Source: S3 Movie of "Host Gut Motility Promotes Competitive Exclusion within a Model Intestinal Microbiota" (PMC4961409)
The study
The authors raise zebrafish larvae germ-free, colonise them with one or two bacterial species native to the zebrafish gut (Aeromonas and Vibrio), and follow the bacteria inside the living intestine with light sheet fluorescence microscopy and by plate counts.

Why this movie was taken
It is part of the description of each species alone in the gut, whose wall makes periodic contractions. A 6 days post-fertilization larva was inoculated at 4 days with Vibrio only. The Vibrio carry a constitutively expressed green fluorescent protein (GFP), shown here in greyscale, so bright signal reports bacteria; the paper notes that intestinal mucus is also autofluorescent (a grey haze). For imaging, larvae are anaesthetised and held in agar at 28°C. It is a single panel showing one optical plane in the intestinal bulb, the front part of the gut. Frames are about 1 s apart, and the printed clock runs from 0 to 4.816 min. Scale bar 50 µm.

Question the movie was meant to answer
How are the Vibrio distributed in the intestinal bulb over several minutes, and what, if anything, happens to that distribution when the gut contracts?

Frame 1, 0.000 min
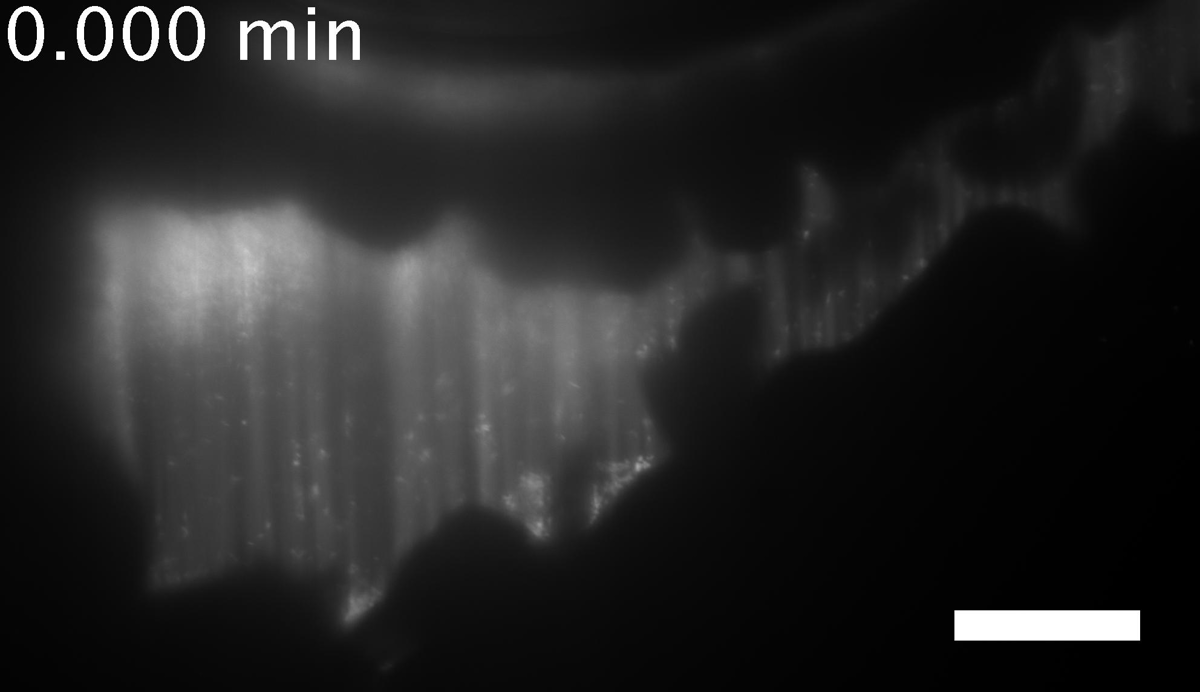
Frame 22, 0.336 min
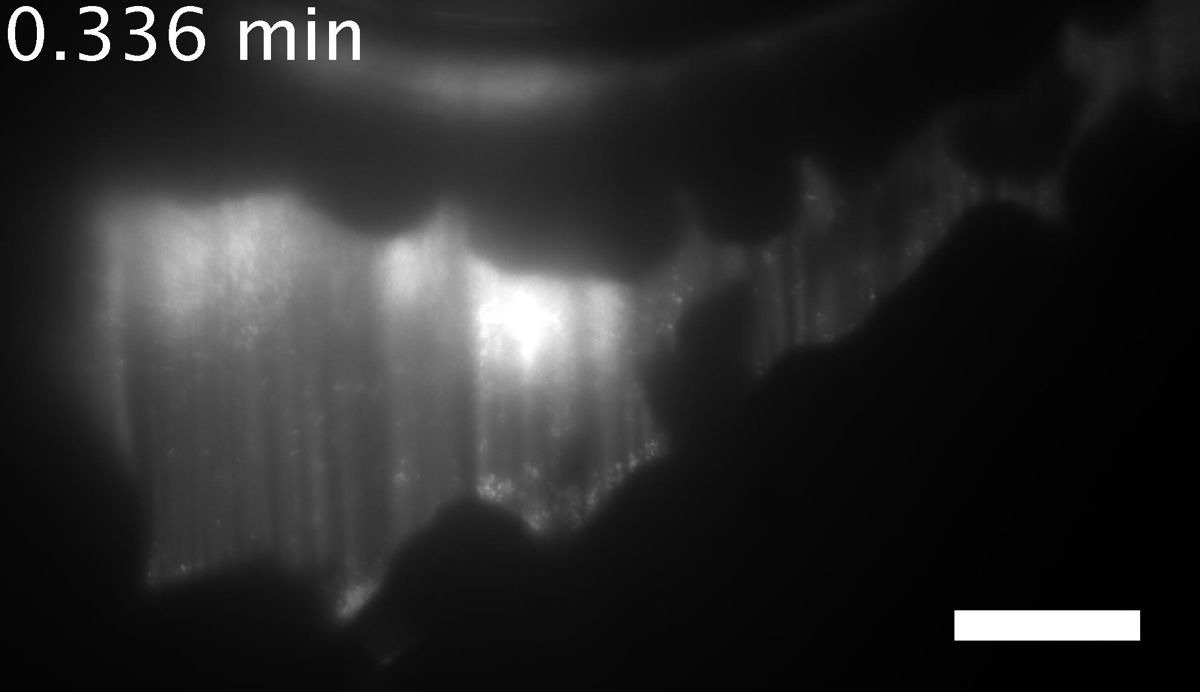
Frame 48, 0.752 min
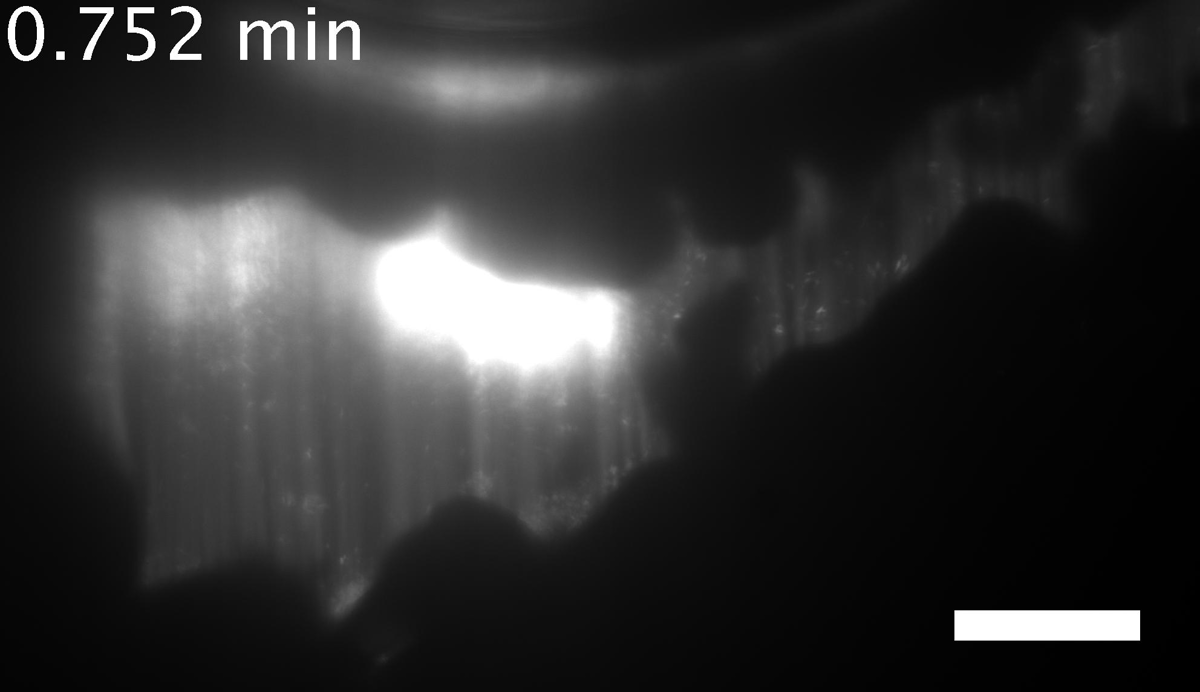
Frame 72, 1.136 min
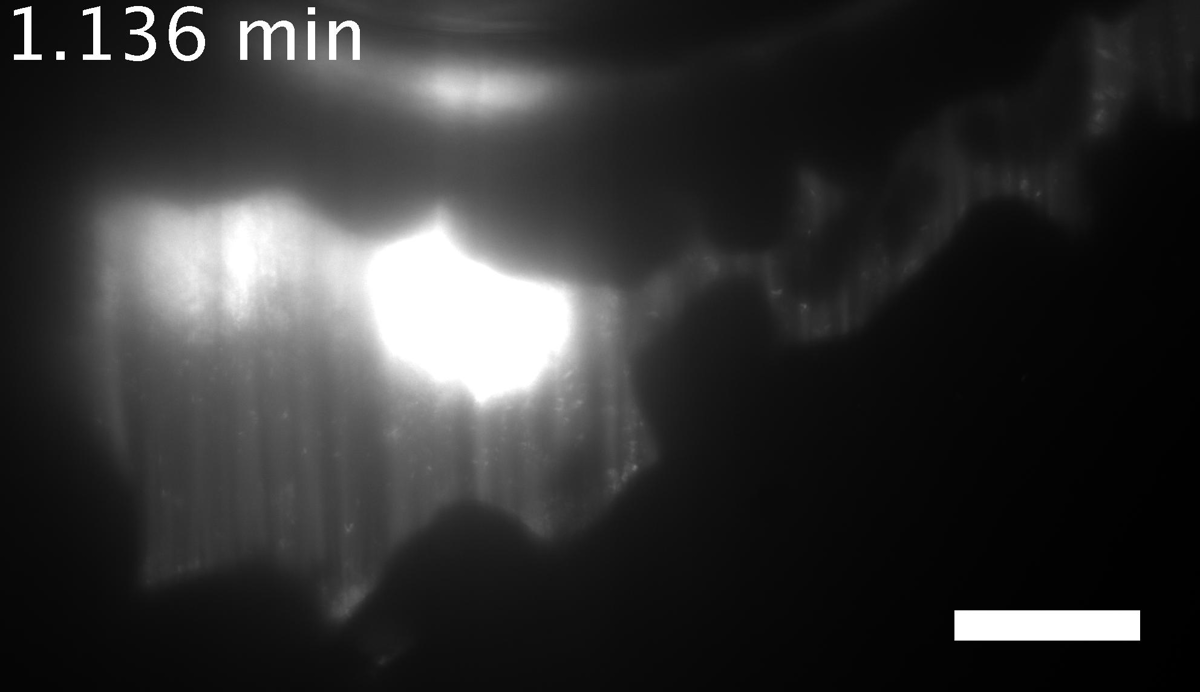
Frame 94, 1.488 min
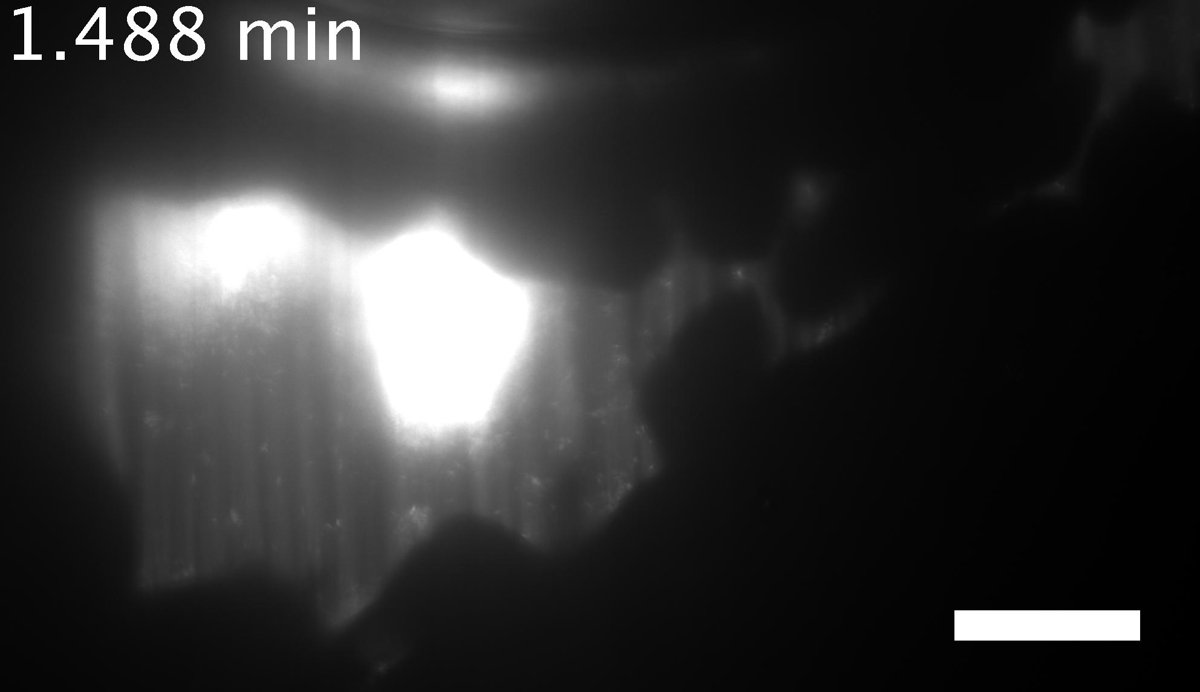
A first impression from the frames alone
A dense Vibrio crowd appears in the plane within seconds of imaging. Frames: at 0.272 min there is only moderate haze beside this wall. By 0.400 min one patch is saturated, and by 0.544 min saturation has spread across the neighbouring fold into the next recess. The passage does not brighten in step, so a change of display scale is unlikely. Knowledge: division and GFP synthesis are much too slow. Inference: cells swam together, a pre-formed mass was carried or rotated into the plane, or the specimen shifted slightly in depth. The transition comes at the start of continuous imaging, so a response to illumination is also possible, but nothing here tests it.

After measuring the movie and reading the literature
Gut bacteria crowd into view within seconds
In one zebrafish larva, glowing gut bacteria built up beside the upper gut wall over about 25 seconds and kept building for three minutes; the paper's caption already mentions this gathering, and the movie cannot tell whether the bacteria swam there or drifted into view from another depth.

In this one larva the bacteria crowd into the imaged plane, quickly and locally. No pixel of the bulb is saturated through frame 18; 3.3% are at frame 25, 5.3% at 35 and about 25% by 229, while the passage and lower-left lumen hold steady. A change of display scale is rejected. The bright arc above the bulb, a rough unsaturated proxy for total light, triples by frame 210, and its steepest five-second climb starts at frame 21, though a rise from frame 112 nearly matches it.

The first reader's account needs one change: the build-up starts at frame 1, with a pulse that peaks at frame 11 and falls back before the main step.

What caused the step is untested here. I first favoured inflow driven by gut contractions, because the pulse and the step coincide with contractions at frames 11 and 25. Counted over all contractions this fails: the signal rose in 5 of 8 and fell in 3 of 8, no different from random timing (p = 0.95), and 8 of 13 for the farther passage (p = 0.42). A sideways jump of the specimen is unlikely, since walls move about half a micron at the step, but pure depth drift cannot be excluded, and walls did move over the first 15 frames. Bright specks in the lower lumen become fewer, from 31-38 to 5-12 per frame, yet most of the early loss precedes the step, so it does not show cells leaving for the dorsal side.

The frames show a flickering cloud that fills one pocket and spreads to the next, without an outline, unlike the compact Aeromonas clump of S7. I infer that existing cells moved into the plane as a loose suspension and stayed. Whether they swam or were carried from another depth is close to even. A light response has no dark control and no support beyond a Vibrio cholerae study in vitro. No other Vibrio movie can test a repeat (0 of 5 opened).

The gathering itself is in print: the S3 caption says a subpopulation aggregates in the anterior bulb. The text, by contrast, reports surprisingly little change in distribution, and Fig 4B begins after the crowd has formed. Dorsal and fold accumulation is known for E. coli in this gut, and dense swimming foregut populations are known for Vibrio. What is left is a seconds-scale onset, seen once, with its cause open.

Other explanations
1. Whole-specimen depth shift, 8%. Against: wall shift during frames 18-24 is about 2 px or less (0.5 um); passage steady. For: walls moved 4-6 px over frames 1-15 with a fall in lower-lumen specks, and x shift reaches 6 px by frame 41 in the lower wall. Pure z drift is not excluded.
2. Light-induced gathering, under 8% and overlapping with swimming. For: in PMC13079933 blue light speeds V. cholerae AJ10 with a modest brightward bias. Against: cell density stayed broadly similar there; here the effect is confined to dorsal pockets. Untested: no dark control, and frame 1 may not be the first exposure.
3. Contraction-driven inflow as the cause of the step: 2 early events fit, but the all-event tests are null. Kept only as one possible route of carriage.
4. Display, splice or mucus autofluorescence, 4%. Against: flat reference regions. Division or new GFP: too slow (established knowledge).

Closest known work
Nearest: PMC4961409 (opened), the source: same movie, caption names the aggregation. Left as new: only the seconds-scale onset in a dorsal pocket, n = 1.
PMC10998401 (opened): E. coli in larval zebrafish gut accumulate in folds and are denser dorsally than ventrally, explained by a physical factor plus inferred taxis; asymmetry stable from 0 to 1 h. Same site; different species, no sudden event.
PMC7112236 (opened): wild-type Vibrio forms dense swimming foregut populations, stable over more than 10 h; motility and chemotaxis mutants shift posteriorly and aggregate. Same species and region; no sudden crowd in the passages read.
PMC13079933 (opened): light speeds V. cholerae AJ10 in vitro. A lead only.
PMC13229379 (opened): Vibrio planktonic and dispersed; no such event in the passages read.

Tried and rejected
Contraction pacing, which I first favoured: 5 of 8 and 8 of 13 contractions with a rise, p = 0.95 and 0.42; high-pass correlation of arc with passage area -0.45 in frames 1-60 but +0.24 and +0.26 later. Wall-shift correlation: -0.65 for frames 1-45, only -0.25 over frames 1-93. Ventral-to-dorsal transfer shown by speck loss: not established, as most early loss precedes the step and specks in the left part return by frames 111-126. Display change: rejected. Sudden lateral jump: rejected. Clump transport as in S7: cloud has no outline and keeps growing. Brightening under any continuous imaging: S4 flat, S1 mean falls 35.5 to 17.5 in 6 s.

